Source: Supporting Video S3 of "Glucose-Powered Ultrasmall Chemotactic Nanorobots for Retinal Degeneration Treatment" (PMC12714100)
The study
The authors make very small (under 10 nm) cerium oxide nanoparticles coated with poly(acrylic acid), some carrying gold as single atoms or as clusters, intended to be powered by glucose. They test them in solution, cultured cells, pig eyes and mice for possible use in the retina.

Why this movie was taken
It is one of three time-lapses, one per particle type, made to look at particles and living cells together. Here the particles are TPP-Au11-CeNPs (cerium oxide with triphenylphosphine-coated 11-atom gold clusters). HT1080 human fibrosarcoma cells were incubated with 20 µg/mL particles for 30 min, washed, stained and imaged by confocal microscopy. Yellow: particles tagged with DiI dye; green: mitochondria (MitoTracker Green FM); red: lysosomes (LysoTracker Deep Red). Overlapping green and red can also look yellow. Single panel, 12 frames; the printed clock runs from 00:00 to 50:25 min (read as minutes:seconds, about 4.6 min per frame). Scale bar 10 µm.

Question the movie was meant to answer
Where are the particles relative to the cell and its labelled mitochondria and lysosomes, and does their position change over time?

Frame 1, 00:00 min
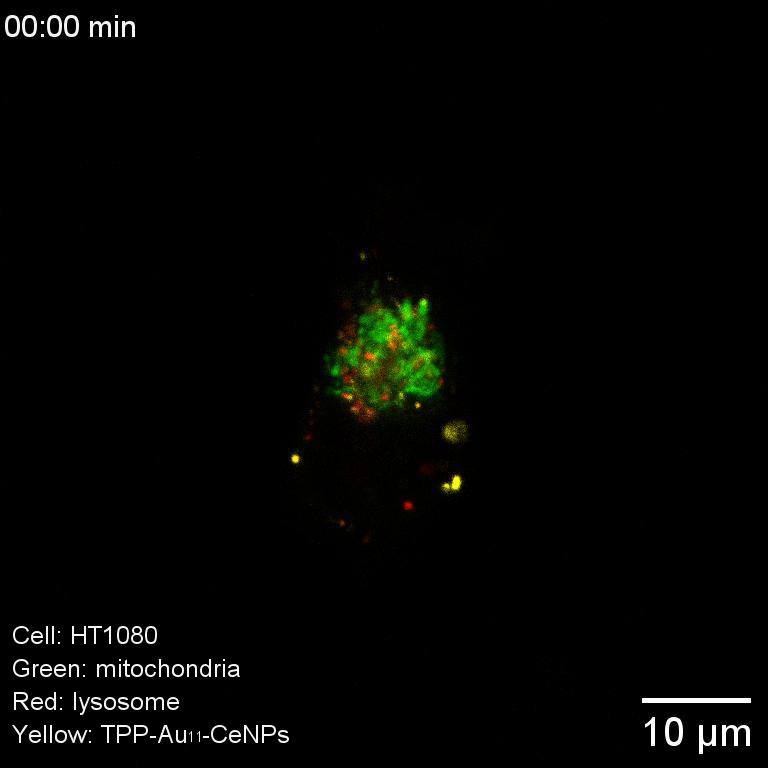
A single HT1080 fibrosarcoma cell has been washed after a 30 min particle exposure, and the movie asks where the cerium oxide particles go in it. Cells usually take up nanoparticles by endocytosis and pass them through endosomes, which acidify and fuse with lysosomes. Motors carry these vesicles along microtubules, so captured particles often move inward over tens of minutes. To act directly on mitochondria, particles would probably have to escape that route; in SAOS-2 cells, similar DiI-loaded ceria still lay apart from mitochondria after 4 h [PMC12908425]. MitoTracker marks the mitochondria, while LysoTracker marks any acidic compartment, including late endosomes.

At the start, the mitochondria form a dense network of short, tangled tubules about 11 µm across, with lysosomes among them and along one flank. A very faint diffuse signal outlines the whole cell, roughly 35 µm long: a thin, lamella-like margin on one side of the network, and on the other a broad region with more lysosomes that may hold the unlabelled nucleus. The clearest particle signals lie in or on that broad region: a bright two-lobed cluster nearly 2 µm long at its side margin, a dimmer round body about 2 µm wide nearby, and a compact spot at the opposite margin. Each must be many sub-10 nm particles, either clumped or packed in a vesicle, or dye they carried. With no membrane marker, they could be inside the cell or stuck to its surface. Small mixed-signal points within the network are ambiguous, since overlapping mitochondrial and lysosomal signals look the same.

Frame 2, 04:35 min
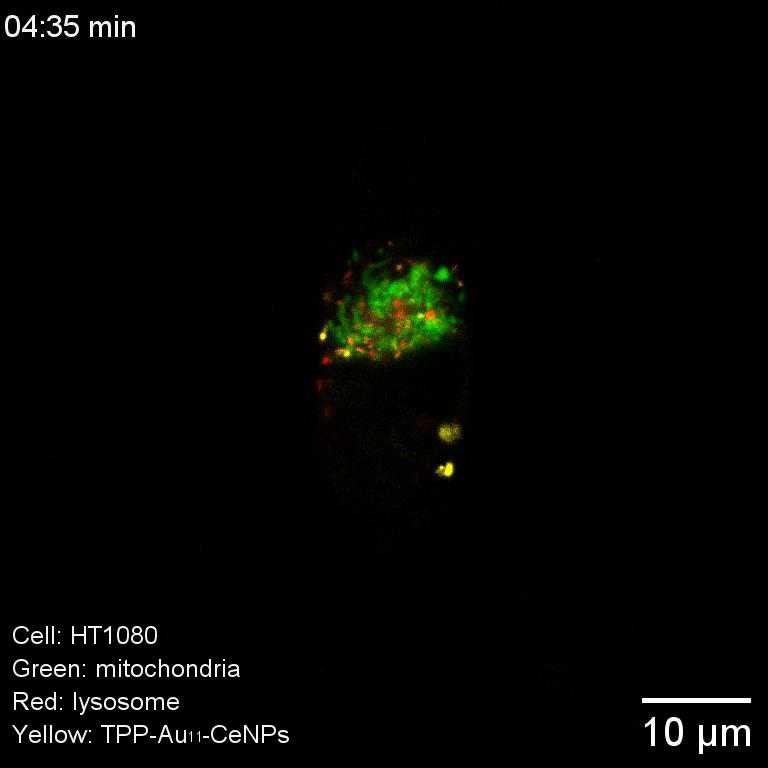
The cell appears to be pulling itself forward. Its mitochondria have shifted about 4 µm toward the thin margin while that margin's outer edge stayed roughly in place, and the opposite end drew in by about 3 µm. The faint outline is therefore shorter, near 32 µm instead of 35 µm. Organelles moving up behind a held front while the rear retracts would suit a crawling HT1080 cell, so the thin margin is probably its front, though a change in focal plane could contribute. The network is now broader and ends in a fairly sharp edge against the dark region, with lysosomes lining its flank. That strengthens the guess that the nucleus fills this space and confines the organelles to one side.

The bright particle cluster moved only about 1.5 µm, so its gap to the mitochondria widened from about 7 to 10.5 µm. The dimmer round body hardly moved, and the cluster has come about 1.4 µm closer to it. Elsewhere, the isolated particle spot on the opposite side is gone, and bright spots now sit at the network's edge near lysosomes. Motors could have carried it the roughly 11 µm between frames, but at this interval the spots cannot be matched. Proximity here does not yet show that particles are inside lysosomes or mitochondria.

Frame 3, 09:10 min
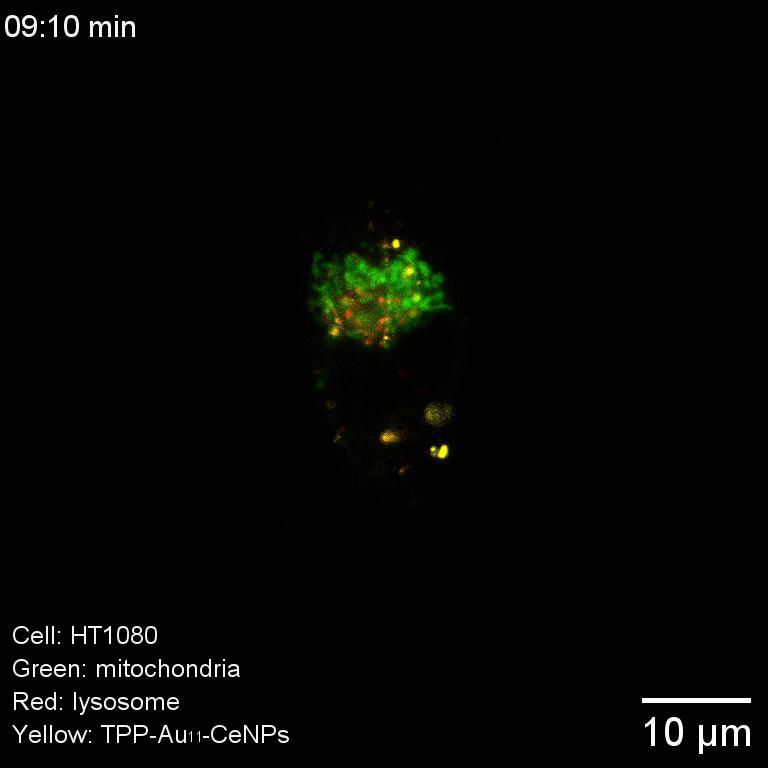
The cell is still drawing up its rear, and the particles ride with that part. The rear end, the bright cluster and the dimmer round body each moved about 2 µm forward, and the mitochondria slightly more, about 2.3 µm, so the gaps between them are nearly unchanged. The faint outer edge at the front has still not clearly advanced, so uniform stage drift cannot account for all of this. The cluster keeps about 5 to 6 µm from the rear end, which fits particles held in or on the cell. Its earlier approach to the round body has not continued, so it was probably not the start of a merger.

A new spot beyond the dark region, well away from the mitochondria, combines particle and LysoTracker signals. Mitochondrial overlap is unlikely there, making it the best candidate so far for particles in an acidic late endosome or lysosome. It may have been transported there or come into focus.

Particle-like spots also appear at the network's outer margin and within it, while lysosomes remain concentrated near the dark region, perhaps gathered beside the nucleus. The spots within the network still do not establish mitochondrial entry.

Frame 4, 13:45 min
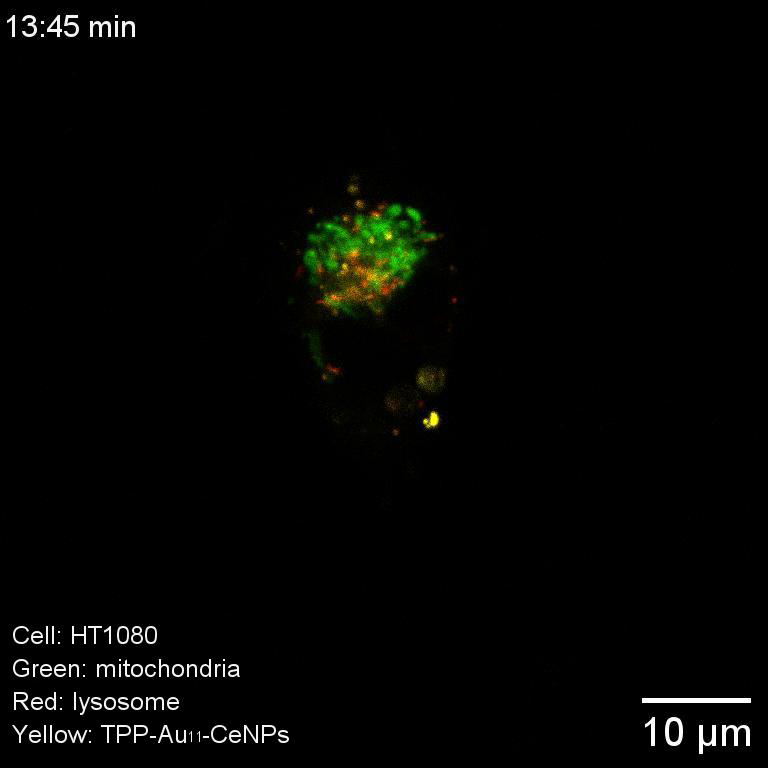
The whole cell has now moved forward: its rear and both large particle bodies advanced about 3 µm, the mitochondria 3.5 to 4 µm, and the faint front edge began to advance too. The particles still show no approach to the network. At 0.65 to 0.8 µm/min this would suit a crawling HT1080 cell. A very faint patch outside the cell shows no comparable shift, which argues against stage drift.

A mitochondrial strand ending in lysosomes now shows clearly along one side of the dark region, and small lysosomes line the other. The diffuse signal also rings this region, leaving it darker than the surrounding cytoplasm. Cytoplasm therefore probably wraps around a nucleus and reaches the particle bodies, making them more likely to belong to this cell.

The candidate particle-lysosome spot is no longer distinct; a faint round body about 3 µm wide lies nearby. It may be that spot out of focus, or a separate vesicle. The round body beside the bright cluster has also dimmed and widened, from about 2.2 to 2.8 µm; a swollen endosome or defocused clump is possible.

Mixed particle-lysosome signals now dot the network's outer margin, compatible with endolysosomal uptake, while mitochondrial entry remains unshown.

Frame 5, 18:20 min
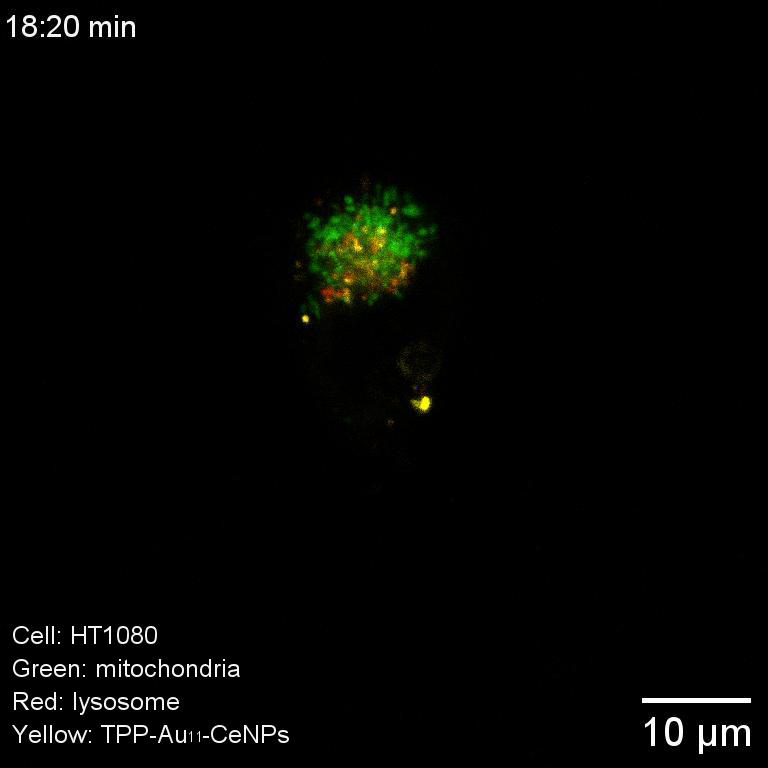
The cell has slowed and become more compact, because its front has paused while the rear still creeps forward. The mitochondria moved only about 0.8 µm and the faint front edge hardly at all, but the bright particle cluster moved about 1.7 µm and the rear end by up to 2 µm. The cluster-to-network centre distance therefore fell by about 1 µm, more likely because the rear is being drawn in than because the cluster travels on its own.

The mitochondria now look more like separate grains than tubules. Fission could do this, as could tubules seen end-on in a slightly different plane. The second is plausible because the network's outer particle-lysosome spots and the lysosomes flanking the dark region have faded too.

The round body has kept its place beside the cluster but is now a faint ring about 4.4 µm wide around a dimmer centre. A thin rim is hard to get by simply blurring a solid clump. It suggests a hollow body with dye at its membrane, either swelling or cut nearer its widest level.

A compact particle spot has appeared next to the mitochondrial strand, with no distinct LysoTracker signal. It may have arrived or come into focus; adjacency is not entry.

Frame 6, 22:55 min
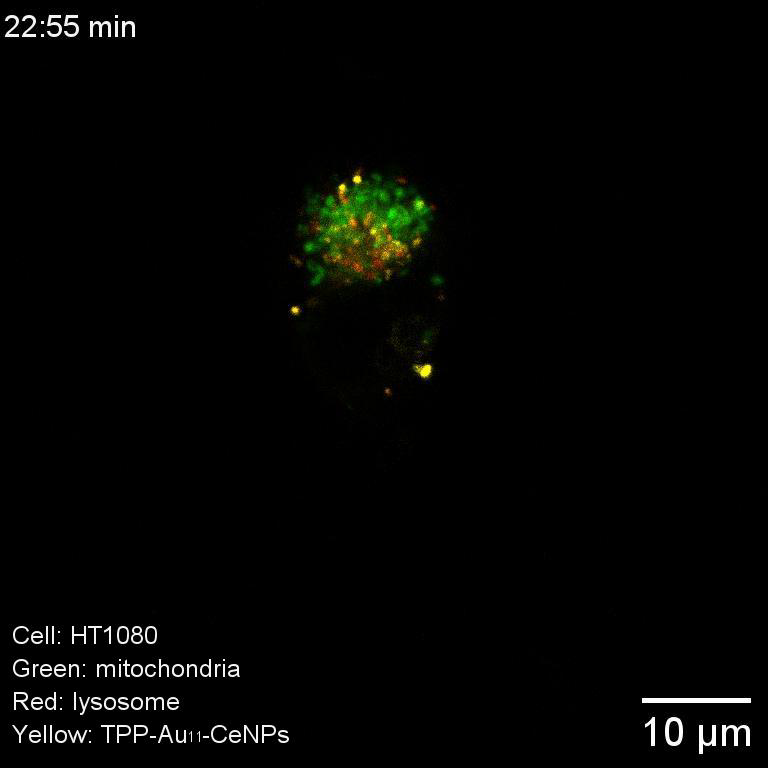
The whole cell is advancing again, and the contents of its rear half are gaining on the mitochondria. Front and rear edges each moved about 2 µm, so the cell's length, near 26 µm, barely changed. The network moved about 2 µm with them, whereas the large particle cluster, its faint round neighbour and a small LysoTracker-containing spot moved about 2.5 to 3 µm. The gap between cluster and network narrows to roughly 9 µm. Because the neighbours moved together, forward flow or contraction of the rear cytoplasm explains it better than transport of the cluster alone, and uniform stage drift cannot.

The compact particle spot persists, but the mitochondria beside it are now about 3 µm away, so it was probably not bound to them. Two bright particle spots have appeared at the network's outer margin, one abutting lysosomes. They may have arrived by transport or come into focus, and contact does not prove fusion.

Isolated mitochondria and a lysosome now show along the dark region's flank near the cluster, strengthening the case that cytoplasm wraps a nucleus there.

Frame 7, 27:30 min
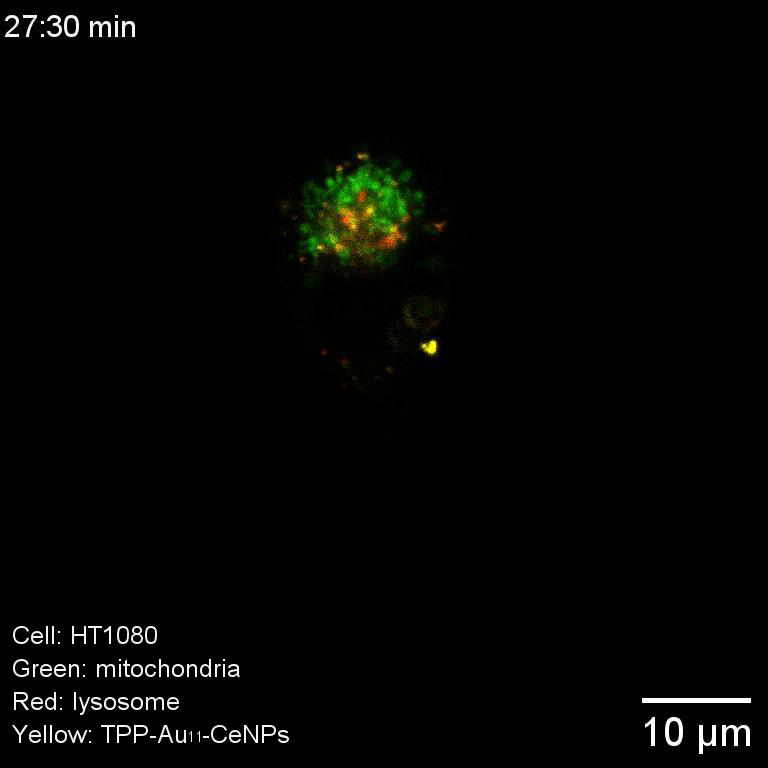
The cell has moved as a unit again: its front edge, rear end and bright particle cluster each advanced about 2 µm, and the mitochondria about 1.5 µm. The distance between cluster and network changed little, by well under 1 µm. Two spots on the network's far margin, if the same pair as before, kept pace with the cluster, so the mitochondria may simply lag behind the rest of the cell.

Those margin spots now show a dimmer, more mixed particle-LysoTracker signal, as maturing endosomes would, although focus or dye fading could do the same. The compact particle spot beside the dark region has vanished.

Small LysoTracker spots now form an arc along the dark region's far side, further evidence of cytoplasm around a nucleus.

The round body moved with the cluster and is still a ring, about 4 µm wide, now with a faint spot at its centre. That favours dye at a membrane, perhaps a swollen vesicle or surface bleb, though defocus can also make rings. Mitochondrial entry remains unshown.

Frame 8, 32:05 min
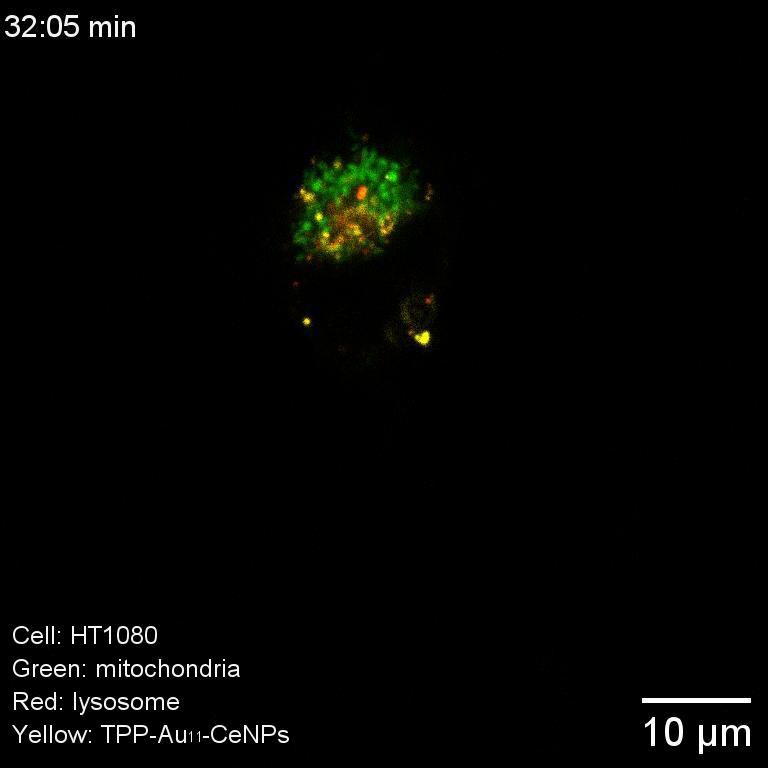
The cell's front edge is reaching ahead of its contents: it advanced about 2 µm, while the mitochondria and the large particle cluster both moved only about 1 µm. The distance between those two is unchanged, so the particles are being carried along rather than delivered.

Beside the dark region, mixed signal has risen again where LysoTracker was strong, including a ring about 1.5 µm wide that looks like an enlarged endolysosome labelled at its rim. DiI is lipophilic, so a labelled rim could be particles at the membrane or dye that has left them. The rise does not show that lysosomes are newly receiving particles: mixed signal was about as high at 18:20 and fell in between, so overlap with mitochondria or a focus change could produce it. One compact body among the mitochondria remains strongly LysoTracker-positive.

The larger ring beside the cluster persists, with small LysoTracker spots at its margin and between it and the cluster. That makes a vesicle more likely than pure defocus, but does not show fusion.

A compact particle spot without clear LysoTracker signal has appeared across the dark region from the cluster, as the nearby lysosome arc faded; a focus change could explain both. Mitochondrial entry remains unshown.

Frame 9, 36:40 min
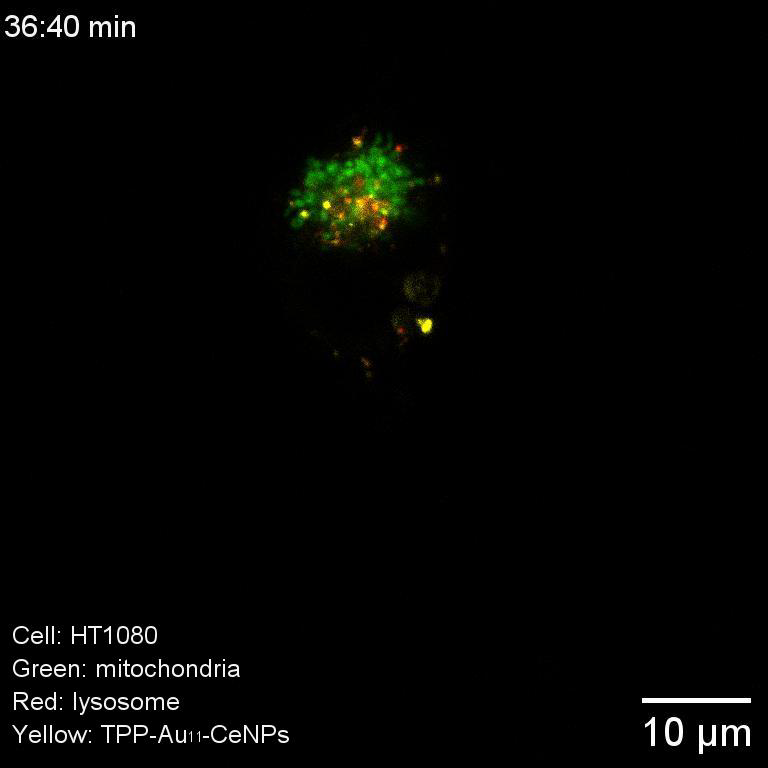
The cell's outer edges have nearly stopped while its contents slide forward a little further: the large cluster and the mitochondrial network each moved about 1 µm in the same direction, with front and rear margins almost unchanged. The gap between them is essentially unchanged, so the particles travel with the cell's interior rather than toward its mitochondria.

The round body moved further, about 2 µm, and now sits about 3.5 µm from the cluster instead of 2.5 µm, so the two are probably separate structures. It looks more filled than ring-like, and its LysoTracker spot is gone, which weakens the idea of a lysosome docked there. A second faint round body, about 2 µm wide, is now clearer beside the cluster with LysoTracker at its edge; both could be dye-labelled vesicles or blebs.

Beside the dark region, the small ring has given way to a compact mixed particle-LysoTracker spot. The enlarged endolysosome may have condensed, or the plane may cut it differently; a nearby strongly LysoTracker-positive body also dimmed, favouring a focus change. Two compact particle spots with little LysoTracker signal stand out among the mitochondria, but they may lie above or below them, so entry remains unshown.

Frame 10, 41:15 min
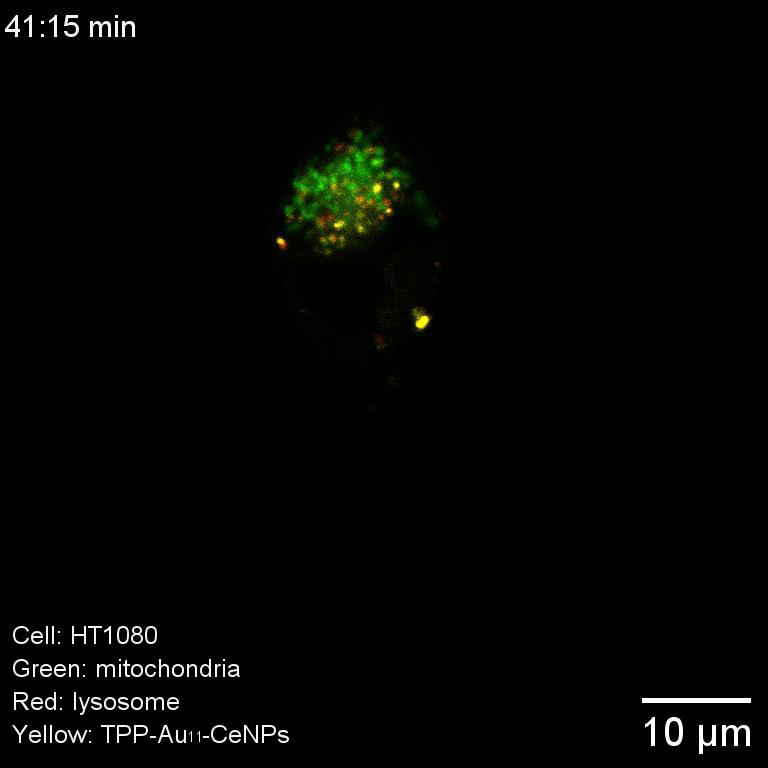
The cell is now extending its front while its rear holds. The faint front edge advanced roughly 1 to 2 µm and narrowed, but the large particle cluster moved only about 0.5 µm and the mitochondria less than 1 µm, with the gap between them still roughly 9 µm. If this cluster is internalised, it is not being hauled toward the mitochondria as a small endosome might be.

A paired particle-LysoTracker spot now sits just outside the mitochondrial network, where mitochondrial overlap is unlikely. Its two signals are offset by about 0.4 µm, so it could be an endosome touching a lysosome, or one vesicle that moved between channel scans. It is a strong candidate for endolysosomal uptake. Elsewhere, LysoTracker-dominated signal has fallen to about half; the dye may be fading with repeated imaging, the plane may have moved, or lysosomes may be less acidic.

The two compact particle spots among the mitochondria are gone, and a similar pair lies across the network. Transport over 5 to 9 µm is possible, but they cannot be matched, and such turnover argues against stable attachment to mitochondria.

Both round bodies have faded, and the larger is again a thin ring, about 5.5 µm wide. A hollow, membrane-labelled body cut near its widest level would look like this; it may also have swollen.

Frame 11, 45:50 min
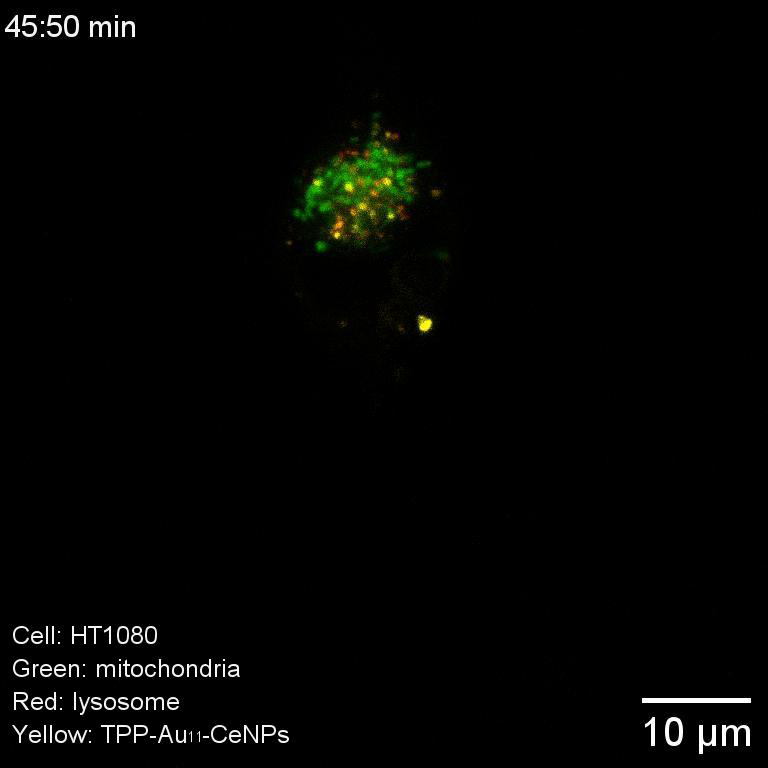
The cell keeps extending a pointed front, by another 1 to 2 µm, while its rear and the large particle cluster stay parked. The cluster moved about 0.4 µm and the mitochondria roughly 1 µm, mostly sideways, with little change in the gap, so a second slow interval again shows no delivery toward the mitochondria.

The bright paired spot just outside the network has given way to a faint one nearby. New particle-LysoTracker pairs lie at the network's outer margin and its edge by the dark region. Their signals are offset by roughly 0.7 to 1 µm, while the large cluster shows no offset between channels, so a fixed channel misalignment is unlikely. Particle-carrying endosomes touching lysosomes would fit, as would vesicles moving between channel scans; fusion is not shown.

A few mitochondria now trail from the network into the base of the extending front, a short strand projects from one side, and a round mitochondrion about 1 µm wide sits apart at the edge by the dark region. Transport, fission or a tilted plane could explain these. The large round body remains a faint thin ring, about 5.5 µm wide, which suits a hollow membrane-labelled body better than a defocused clump. Mitochondrial entry remains unshown.

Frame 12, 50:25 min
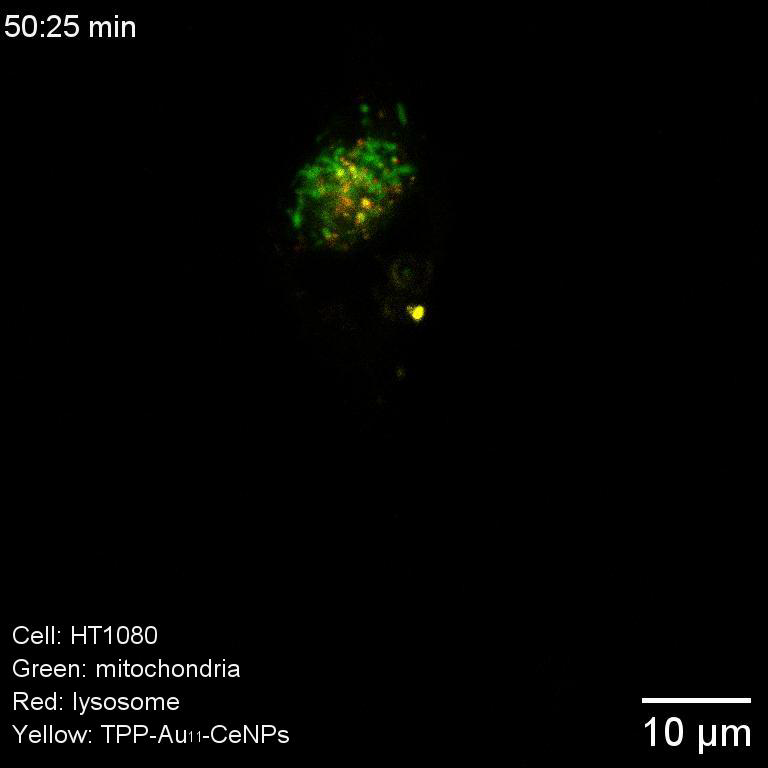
Mitochondria are entering the cell's extended front. A rod-shaped mitochondrion nearly 2 µm long and a short chain of round ones now lie ahead of the network, inside the pointed protrusion; focus could contribute. In other migrating cancer cells, mitochondria localize at the leading edge along microtubules, where energy demand is high [PMC8036886]. The round mitochondrion by the dark region is gone.

The large particle cluster is moving again, about 1.3 µm, while the mitochondria shifted about 1 µm. The nearest gap stays around 8 to 9 µm, so this is no delivery. A faint spot behind the cluster kept its place, arguing against uniform stage drift; it may lie in an anchored tail or outside the cell.

The margin particle-LysoTracker pairs are no longer distinct, and mixed signal is concentrated within the network. Endolysosomes may be gathering there, but mitochondrial overlap remains possible.

The round body is again narrower and brighter, a ring about 4 µm wide with a faint MitoTracker-channel spot inside, so steady swelling is unlikely. A hollow body cut at changing levels would explain both its wide and narrow phases.

Over 50 minutes, particles stay in or on this cell, some probably in acidic vesicles; mitochondrial entry is never shown.

